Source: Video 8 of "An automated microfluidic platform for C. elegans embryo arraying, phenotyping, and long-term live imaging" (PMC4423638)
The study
The authors built a microfluidic chip in which C. elegans worms are cultured and their naturally laid eggs are carried by flow into small individual traps (micro-incubators, about 35 µm wide and 38 µm long), where each embryo can be filmed for hours. They use it to study embryonic development, mitochondria and mitochondrial stress responses.

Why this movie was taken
It follows mitochondria in one tissue, the intestine, in a single living embryo held in a micro-incubator. The strain is Pges-1::mito::gfp (SJ4143): GFP (green) is targeted to mitochondria and made under the intestinal ges-1 promoter. Each frame merges a brightfield image (grey) with the fluorescence image, one focal plane, 63x NA 1.4 oil objective; the chip is typically kept at 25 °C. A slow flow of liquid holds the embryo in place. Single panel; the printed clock (hours:minutes) runs from 00:00 to 08:00, about 15 min per frame. Scale bar 10 µm.

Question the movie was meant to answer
Does the mitochondrial GFP signal in intestinal cells change as the embryo develops and, if so, when and where?

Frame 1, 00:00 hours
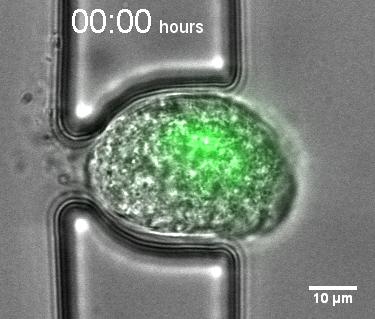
The system is a *C. elegans* embryo building its gut inside a rigid eggshell, fuelled by maternal yolk and lipid. From other work, the whole intestine, usually 20 cells, descends from a single blastomere, E. Its daughters move inward at gastrulation, and GATA factors such as ELT-2 switch on gut genes including ges-1. Here that promoter drives GFP carrying a mitochondrial import signal, so the signal depends on promoter activity, protein synthesis and import, and on how many mitochondria lie in the focal plane. Brightness is therefore not a direct measure of respiration. The experiment asks when and where this signal changes as the gut forms.

The gut lineage has already differentiated enough to express the reporter: mito-GFP fills an internal cluster, strongest at its core, while the tissue toward the trap's narrow opening is nearly dark. That dark end is probably the future head, since the intestine normally lies behind the pharynx, but no landmark confirms this yet. The embryo is still a compact, granular ovoid with no clear body fold, which suggests a stage before evident elongation, probably during or after late gastrulation. Individual mitochondria are not resolved, partly because out-of-focus gut cells add haze, so network shape cannot be judged.

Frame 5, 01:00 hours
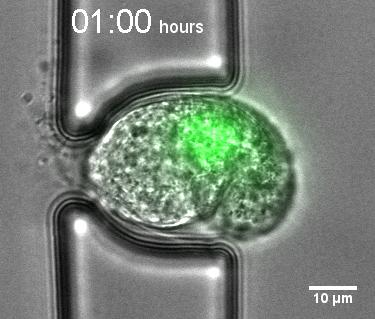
The embryo has begun morphogenesis, bending from an ovoid into a comma. A shallow ventral notch is visible by 00:30 and deepens into a cleft by 01:00, separating a broad head from a smaller tail lobe. This supports the earlier guess that the dark end by the trap's narrow opening is the head, and places the start of the movie just before elongation. From other work, the epidermis encloses the embryo ventrally, then actomyosin contraction, strongest in the lateral seam cells, squeezes it circumferentially. Because the eggshell is rigid, the lengthening body must fold.

The gut's mito-GFP has changed from a diffuse patch into a compact domain with a sharp anterior edge, dorsal to the cleft, and only slightly brighter at its core; only faint haze reaches the tail. The brightly labelled area shrinks by about a quarter from 00:00 to 01:00, while the signal summed over the whole embryo and its glow stays level to within about 2%. The label has therefore been gathered together rather than increased, as expected if gut cells pack into a tighter primordium or move into the focal plane. Synthesis driven by ges-1 may continue, but it adds no visible net signal in this hour.

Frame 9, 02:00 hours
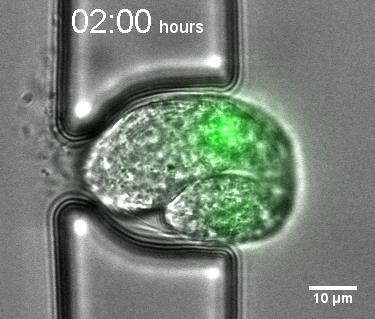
The embryo is elongating from the comma to roughly the 1.5-fold stage. Between 01:15 and 02:00 its tail pushes forward beneath the head, and the ventral cleft becomes a long fold separating two body limbs. The shell's outline barely changes, so the added length goes into folding. Epidermal actomyosin contraction probably drives this. Body-wall muscle contributes to later elongation in other work, but no twitching can be judged at this frame spacing.

The intestine is being bent along with the body. Mito-GFP remains strongest in the dorsal limb, but by 02:00 a second, weaker, mottled domain is distinct inside the tail, while the tail tip stays nearly dark. This fits posterior gut cells carried around the bend, ending before the non-intestinal tail tissue. Their signal could come from cells entering focus or from further reporter synthesis. The dorsal domain looks smaller and somewhat dimmer at 02:00, so the frames show redistribution along the gut rather than a clear overall rise in expression.

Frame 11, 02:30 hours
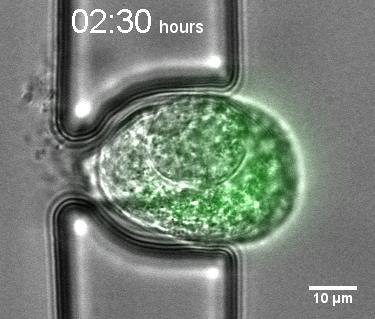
The elongating embryo changes posture inside its shell, and the gut is displaced with it. At 02:15 the head and tail limbs are still recognizable. By 02:30 the single long cleft has given way to a rounded body profile overlying a limb that curves toward the trap's narrow end, where the body has also pulled back from the shell. This abrupt change suggests that the embryo has rolled as well as lengthened to about two-fold. In other work, body-wall muscle begins twitching and rolling the embryo near this stage; muscle activity is therefore likely here, but contractions are not resolved.

The intense dorsal mito-GFP patch is gone by 02:15, replaced by a more even, mottled signal around the bend and in the tail limb. Such rapid loss fits gut cells shifting relative to the focal plane better than GFP breakdown or mitochondrial loss. Signal nearly reaching the visible tail end at 02:15 means the earlier dark "tail tip" was not a dependable posterior gut boundary.

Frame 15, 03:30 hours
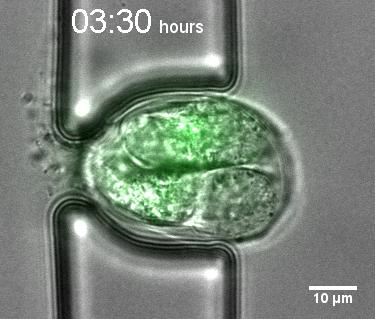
The embryo has become an actively repositioning, folded tube. Its posture differs at every 15-minute time point, with limbs crossing and regrouping while the shell stays put. From other work, embryos at this stage roll because body-wall muscles now contract, and muscle tension helps drive elongation beyond two-fold; muscle is the likely motor here, although single twitches fall between frames. Narrower, sharply bounded limbs packed side by side by 03:30 fit further elongation, perhaps past two-fold.

The intestine is carried along as a continuous organ cut at changing places by the focal plane. Mito-GFP appears in two separate stretches at 02:45, gathers at the wide end by 03:00, then occupies both apposed limbs at 03:30. Rounded lobes with little signal at 03:00 and 03:30 are probably non-intestinal head or tail, so trap position no longer identifies the head. Peak brightness rises by 03:00 and falls again, showing no sustained expression change. Refractile granules in the labelled limbs are probably yolk, lipid or gut granules.

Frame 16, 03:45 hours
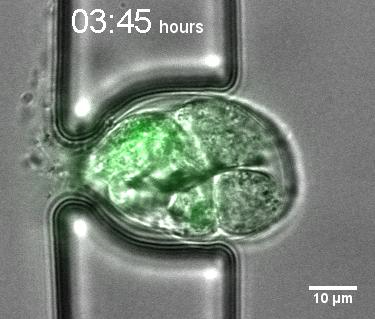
The embryo has refolded again within 15 minutes, moving its gut much faster than growth alone would. The two long, labelled limbs seen at 03:30 are replaced by several shorter body profiles separated by new oblique boundaries, so the focal plane now cuts the tube at more places. Muscle-driven rolling remains the likely cause. The extra profiles fit a longer, more tightly folded body, but a change of viewing angle could also produce them.

Mito-GFP is now concentrated in one broad profile at the trap's narrow end, with a small separate patch in the opposite limb, probably another slice through the same intestine. The two profiles at the wide end are nearly unlabelled. One was already dark at 03:30 and has barely moved, whereas the other occupies space that held weakly labelled tissue. That local loss fits non-intestinal head or tail tissue replacing gut in the focal plane better than reporter shutdown, and overall expression shows no clear change.

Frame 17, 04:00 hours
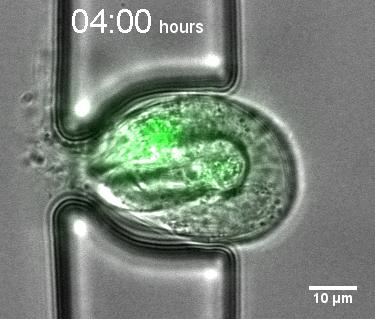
The embryo has refolded again. One long body limb now curves around the wide end as a U, wrapping a narrower limb with a rounded end, either a tip or a bend leaving focus. The cleft between the two wide-end profiles is gone, and a continuous band of body occupies their place. This nested packing fits further elongation beyond two-fold, with muscle-driven rolling probably still setting the posture, although one section cannot give the body length.

The intestine is cut in two main places. Mito-GFP is intense and compact in the limb near the narrow end, and a second, granular patch marks the enclosed limb's rounded end. Most of the outer U is nearly unlabelled, and the bright patch stops abruptly along it. That could be the junction between gut and pharynx, or a section grazing body wall beside the gut. The patch is brighter than at 03:45, but gut returning to focus could explain this without new expression.

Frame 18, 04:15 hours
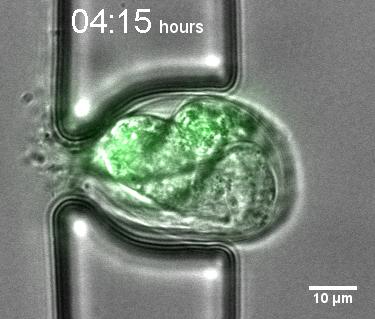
The embryo has refolded again, and the outer U that wrapped the wide end is gone. A broad, rounded, nearly unlabelled body profile now fills much of that end, while two labelled profiles lie side by side along the opposite flank, separated by a sharp notch. Fluid-filled space has opened between this notch and the unmoved shell, so the body is bending independently of its shell. Muscle-driven rolling remains the likely motor.

The intestine now passes through the focal plane in both flank profiles. Mito-GFP fills the one at the narrow end and is mottled in the other, with weaker signal in the tissue joining them, as expected if one gut tube dips through focus around a bend. Small dark spots in the signal are probably yolk, lipid or gut granules excluding mitochondria. The compact peak of 04:00 has given way to two more even, dimmer domains, while the summed signal is unchanged, supporting focus rather than new expression as its cause. The unlabelled profile is broad enough to be the head, and a fine line inside it could be pharyngeal, but neither is certain.

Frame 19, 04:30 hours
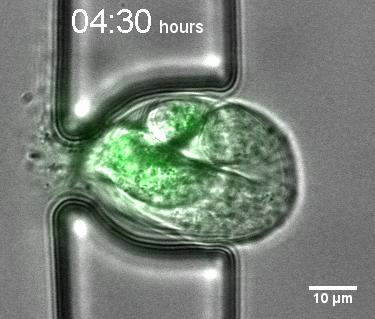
The embryo has refolded again, probably by muscle-driven rolling. The broad, rounded profile at the wide end has been replaced by a body bend, with two limbs meeting around a narrow cleft and pressing against the shell there. A smaller rounded profile, seen as a tip or a bend cut in cross-section, now sits along the flank where the larger labelled profile lay.

The intestine still meets the focal plane mainly toward the narrow end. Mito-GFP now extends from there into the middle of the embryo and is finely granular, with small dark spots that again fit storage granules excluding mitochondria. The small flank profile is labelled on only one side, as expected if the section catches gut beside non-intestinal tissue. Nearly all of the wide-end bend is unlabelled. Such a long dark stretch could be head and pharynx, but also body wall grazed above or below the gut, so the head assignment remains open. The signal has moved with the body, without a clear change in expression.

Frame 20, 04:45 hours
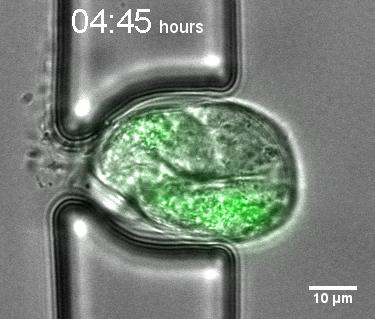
The embryo has refolded again, carrying its gut to the opposite end of the shell within 15 minutes. The small rounded profile on the flank is gone. Two body limbs now run side by side along a long cleft and join in a bend at the narrow end, where fluid-filled space separates the body from the shell on one side. Muscle-driven rolling remains the likely motor.

The intestine now fills much of one limb, with mito-GFP brightest toward the wide end, where tissue was nearly unlabelled at 04:30. A smaller patch marks the other limb, and the bend between them is only weakly labelled, as expected if one gut tube leaves the focal plane there. Such a fast exchange fits movement better than reporter being made at one end and lost at the other. Beyond the smaller patch, unlabelled tissue extends to the wide end, crossed by an oblique boundary. It could include the head, but no pharynx is identifiable. Mito-GFP looks finely granular, though individual mitochondria remain unresolved.

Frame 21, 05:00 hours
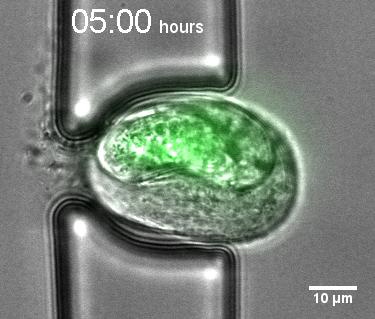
The embryo has refolded again, swapping which side of the shell holds most of its visible gut. One broad limb, ending in a rounded tip or bend, now lies against a long outer limb that curves around it at the wide end. The fluid-filled space beside the former bend has largely closed, so the body has shifted within an unmoved shell, most likely by muscle-driven rolling.

The intestine fills most of the inner limb, where mito-GFP is bright and continuous, fading toward its rounded end. Small dark spots near the narrow end again fit storage granules excluding mitochondria. The outer limb, lying where signal was strongest at 04:45, is nearly unlabelled; it could be head or body wall sectioned beside the gut.

The bright area is larger than at 04:45, and a faint glow spreads beyond the shell, so out-of-focus gut probably adds light. Reporter accumulation may contribute, but the increase would need to persist through further postures to show that.

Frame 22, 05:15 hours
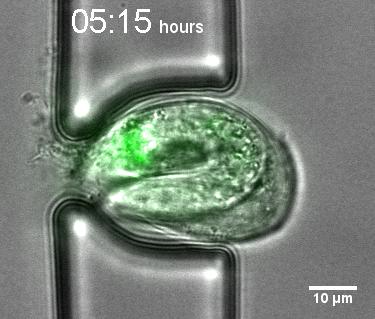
The embryo has refolded again, and its gut has left much of the plane it filled at 05:00. The broad labelled limb has been replaced by a U-shaped stretch of body: two limbs lie along a long cleft and join in a bend near the wide end, with weakly labelled tissue packed outside that bend. Muscle-driven rolling remains the likely motor, and this tight nesting fits a long, folded body.

The intestine now gives one compact, intense mito-GFP patch near the narrow end of one limb. Signal is weak and mottled around the bend, where many refractile granules, probably lipid, yolk or gut granules, suggest intestine lying partly in the section. The other limb tapers toward the narrow end and is only faintly labelled; it could be a tail or a limb leaving focus.

The larger bright area of 05:00 did not persist, so it is better explained by gut position and focus than by a lasting rise in reporter. The surrounding glow also shifted toward the narrow end with the patch.

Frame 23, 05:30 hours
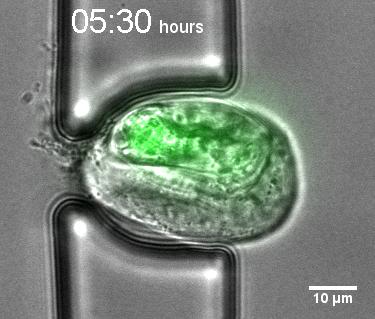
The embryo has refolded again, bringing a long stretch of gut back into the focal plane. The two-limbed U of 05:15 is replaced by a broad inner limb, rounded near the narrow end, lying against an outer limb that runs along the opposite flank and appears to continue around the wide end. Muscle-driven rolling remains the likely motor.

The intestine now fills much of the inner limb. Mito-GFP is brightest near its rounded end and continues, mottled, toward the wide end. Dark spots and refractile granules within the brightest region again fit storage granules among mitochondria. A thin unlabelled rim caps the rounded end, as expected if body wall surrounds gut at a bend, although a tip is possible. The outer limb is nearly unlabelled along the flank, so it is probably non-intestinal tissue or body wall grazed beside the gut.

The extensive signal and glow beyond the shell resemble 05:00. Their return leaves gradual reporter accumulation possible, but gut position and out-of-focus light could explain both.

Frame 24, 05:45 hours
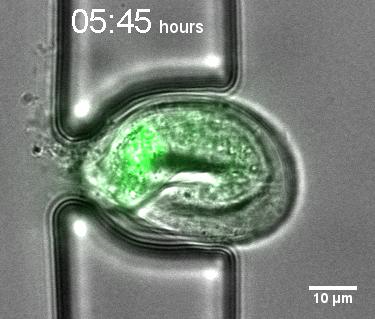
The embryo has refolded again, probably by muscle-driven rolling. The broad inner limb with its rounded end has been replaced by a C-shaped stretch of body that crosses the narrow end, runs along one flank and turns back at the wide end around a central cleft. A narrower, nearly unlabelled limb lies along the opposite flank, and fluid-filled gaps now separate the body folds.

The intestine still gives its strongest mito-GFP near the narrow end, but that bright stretch now lies across the embryo and reaches toward the opposite flank, where tissue was almost dark at 05:30. The rest of the C is weakly labelled yet packed with small refractile granules, probably lipid, yolk or gut granules. It may be gut cut off-centre, or gut cells with less reporter; one plane cannot distinguish these. The glow beyond the wide end has faded as the gut shifted, again favouring position and focus over a lasting change in expression.

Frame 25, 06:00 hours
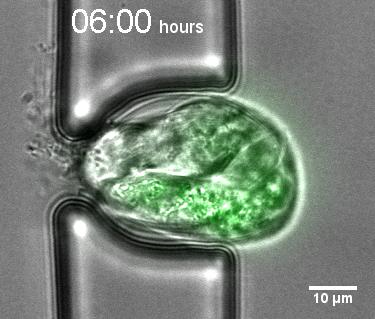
The embryo has refolded again, probably by muscle-driven rolling, and its gut has moved to the opposite flank. The C-shaped stretch is gone. Two limbs now lie along a cleft, with an oblique boundary near the wide end where another fold meets them, and fluid-filled space has opened between one limb and the unmoved shell.

The intestine now runs lengthwise through the flank limb that was nearly unlabelled at 05:45. Mito-GFP there is granular and interspersed with refractile bodies, probably yolk, lipid or gut granules, and it is strongest toward the wide end. The narrow end, brightest 15 minutes ago, is now occupied by the other limb's rounded, unlabelled end. That limb could be the head, but no pharynx is identifiable.

The compact peak has become a longer, less intense stretch, and glow has returned beyond the wide end. Both fit gut tilting through the focal plane, with more of it lying out of focus there, rather than a change in expression.

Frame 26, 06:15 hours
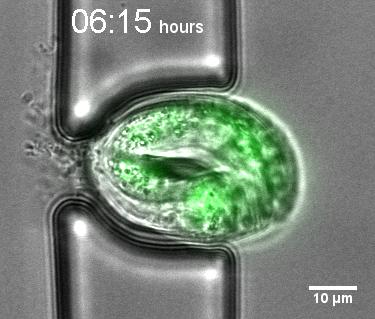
The embryo has refolded again, probably by muscle-driven rolling, so that its gut meets the focal plane in more places. The nearly unlabelled rounded end that filled the narrow end at 06:00 is gone. Body limbs now surround a central lens-shaped cleft and appear to join around the wide end, while the fluid-filled space along one flank has closed.

The intestine gives granular mito-GFP on both sides of the cleft near the narrow end, a mottled band around the wide-end bend and a compact, bright patch in the opposite flank. One long gut tube weaving through the section could produce all of these. Small dark spots within the signal again fit storage granules among mitochondria. Fine parallel lines beside the bright patch may be body-wall muscle or epidermal folds, but cannot be identified here.

Mito-GFP has not merely been rearranged. The brightly labelled area is about half as large again as at 06:00, and the signal summed over the embryo and its glow is about 11% higher, above every earlier time point. Earlier refolding kept that sum within about 7% of its mean, so gut cells may now be adding reporter. A single posture cannot establish this.

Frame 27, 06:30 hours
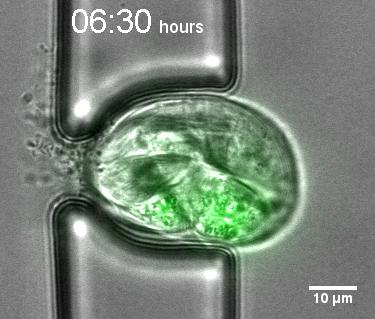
The embryo has refolded again, probably by muscle-driven rolling, and most of its in-focus gut is now gathered on one flank. The central cleft of 06:15 has gone. A broad outer limb now runs along the opposite flank and around the wide end, separated by an oblique boundary from the body folds inside it.

The intestine appears in two neighbouring profiles, a large one toward the wide end and a smaller one toward the narrow end, separated by a notch at the shell. These could be two limbs, or one gut tube creased at a sharp bend. Mito-GFP there is bright and finely granular, with dark spots among it, so gut cells probably lie squarely in focus. Individual mitochondria still cannot be traced.

The outer limb has lost the mottled signal seen around the wide end at 06:15 and shows faint lengthwise lines, perhaps muscle or pharynx; gut has probably left that part of the section. The bright area has shrunk by about 30%, yet the summed signal stays high, about 23% above its mean before 06:00. The rise seen at 06:15 has thus persisted through a different posture, which makes reporter accumulation more likely than a change of focus alone.

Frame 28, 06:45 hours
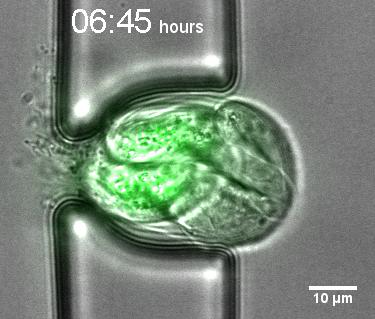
The embryo has refolded again, probably by muscle-driven rolling, and has carried its in-focus gut from one flank to the narrow end. The broad outer limb of 06:30 is gone. Two limbs now lie side by side along a dark cleft at the narrow end, while several sharply bounded, nearly unlabelled body profiles pack the wide end.

The intestine fills both narrow-end limbs, probably two stretches of one tube folded back on itself. Mito-GFP is intense in each, broken by dark spots and refractile bodies that again fit storage granules among mitochondria. The wide-end flank that held the large labelled profile is now almost dark, with fine lines that could be body-wall muscle, epidermal folds or early cuticle. It could include the head, but no pharynx is identifiable.

The gut's summed signal has risen again, by about 19% since 06:30 and to about 46% above its mean before 06:00. More gut in focus enlarges the bright area, but this is the third successive high value, each in a different posture, and no earlier refolding moved the sum by more than about 7% from that mean. Gut cells have therefore probably accumulated mito-GFP late in embryogenesis, through more synthesis and import, more mitochondria, or both.

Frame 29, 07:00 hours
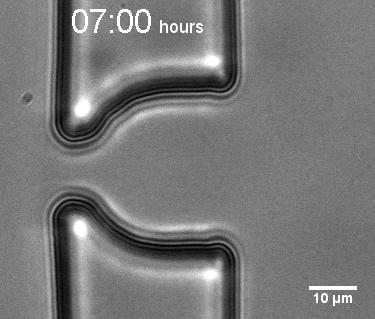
The embryo has left the micro-incubator, most likely because it hatched between 06:45 and 07:00. At 06:45 it was still tightly folded within its shell; now worm, eggshell and mito-GFP are all absent. The disappearance of signal therefore says nothing about gut mitochondria or reporter expression.

The timing fits hatching: about six hours separate the comma stage from this loss, against roughly five and a half in the same study's wild-type embryo filmed at 25 °C. The tightly folded body and repeated posture changes up to 06:45 also fit a late, muscle-active embryo. In other work, embryos hatch by weakening the shell with secreted enzymes and pushing with body movements. Here neither shell rupture nor an emerging larva was captured, so an intact embryo could instead have been dislodged.

The missing shell does not decide between these. Among the study's other hatched embryos, some leave a collapsed shell in the trap for more than an hour, while others leave a bare trap by the next frame. Flow probably carried this shell away, together with the granular material near the narrow opening; a stronger flow disturbance could have cleared both as well.

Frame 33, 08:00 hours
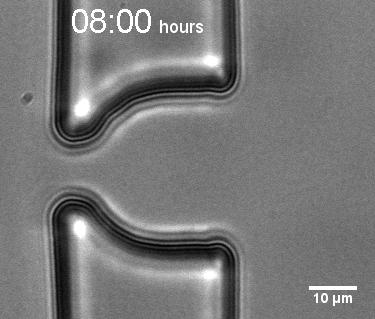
The embryo has not come back: from 07:00 to 08:00 the micro-incubator holds no worm, eggshell or mito-GFP, so this hour adds nothing about gut mitochondria. The absence of signal only confirms that the earlier GFP came from the embryo.

Hatching remains the likeliest explanation. The narrow opening is only about 10 µm wide, too tight for an intact, rigid egg, which would have had to leave by the wide end against the flow that held it. An emptied shell is flexible enough: elsewhere in the study one folds through the narrow opening and leaves a bare trap. Neither exit was captured here, so this is still inference.

Across the movie, intestinal cells carried mito-GFP from before elongation until the last view at 06:45. The signal gathered into a compact domain around the comma stage without a net increase, then moved with the folding, rolling gut while its sum stayed nearly level. From 06:15 to 06:45 that sum rose to about one and a half times its earlier mean, so reporter probably accumulated shortly before departure. This does not separate more mitochondria from more GFP per mitochondrion, and does not report mitochondrial activity.

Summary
The embryo builds its intestine from the E lineage while the epidermis and, later, muscle shape the body inside a rigid eggshell. The ges-1 promoter makes GFP in gut cells, which import it into mitochondria, so the signal marks gut identity and position rather than respiration. At 00:00 the gut was already labelled in a compact, unfolded embryo. A ventral cleft appeared by 00:30 and made a comma by 01:00, as mito-GFP gathered into a smaller, sharp-edged domain without a net increase. Around 02:00 the embryo reached about 1.5-fold, and a second labelled domain appeared in the tail limb. From 02:15–02:30 its posture differed at nearly every time point, probably because muscle had begun rolling it. The gut then crossed the focal plane at changing places until 06:45, by which time the body was tightly folded and its summed mito-GFP had risen over three successive time points. By 07:00 embryo, shell and signal were gone, most likely through hatching, although neither rupture nor a larva was seen. The trap stayed empty until 08:00.

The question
Yes: mito-GFP changes in place throughout, and in total amount late. It is a diffuse internal cluster at 00:00, a compact domain at 01:00, and then separate or elongated stretches that follow the folding gut, as at 03:45, 05:00 and 06:00. Posture and focus change its peak and extent within 15 minutes, as between 05:00 and 05:15. Yet the signal summed over the embryo and its glow stays within about 7% of its mean from 00:00 to 06:00. It then reaches about 19% above that mean at 06:15, 23% at 06:30 and 46% at 06:45, in three different postures, so the gut probably accumulates reporter in the last hour before departure. Bleaching could hide earlier synthesis, display clipping makes the sum approximate, and this is one embryo. The sum cannot separate more mitochondria from more GFP in each. In the same study's body-wall-muscle mito-GFP embryo the signal rises more than twentyfold before departure, so the gut change here is small. Onset precedes the movie, and the loss at 07:00 is departure from the trap.

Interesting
First, dark spots and refractile bodies sit within mito-GFP from about 04:15, including 05:30 and 06:45. They may be yolk, lipid or gut granules excluding mitochondria; gut granules form early in the gut lineage and persist through embryogenesis [PMC13617980]. Confidence is moderate; vitellogenin, lipid and lysosome-related markers imaged with mito-GFP would identify them.

Second, granule-rich tissue was only weakly labelled at 05:15 and 05:45 while nearby gut was bright. Gut cells might differ in reporter level or mitochondrial content, but an off-centre section is at least as likely, so confidence is low. Confocal stacks with a second ges-1-driven, non-mitochondrial fluorophore and a gut nuclear marker would separate these, and would also test what rises after 06:00.

Third, posture changed at each time point up to 06:45, so no sustained quiet period before departure is evident. Brief pauses would be missed: in other work, embryos about an hour before hatching pause rhythmically every 25–50 seconds, driven by the RIS neuron [PMC9448323]. Confidence is low that this embryo was continuously active; filming every few seconds, with a muscle calcium reporter and RIS-deficient or paralysed mutants, would test timing and motor.

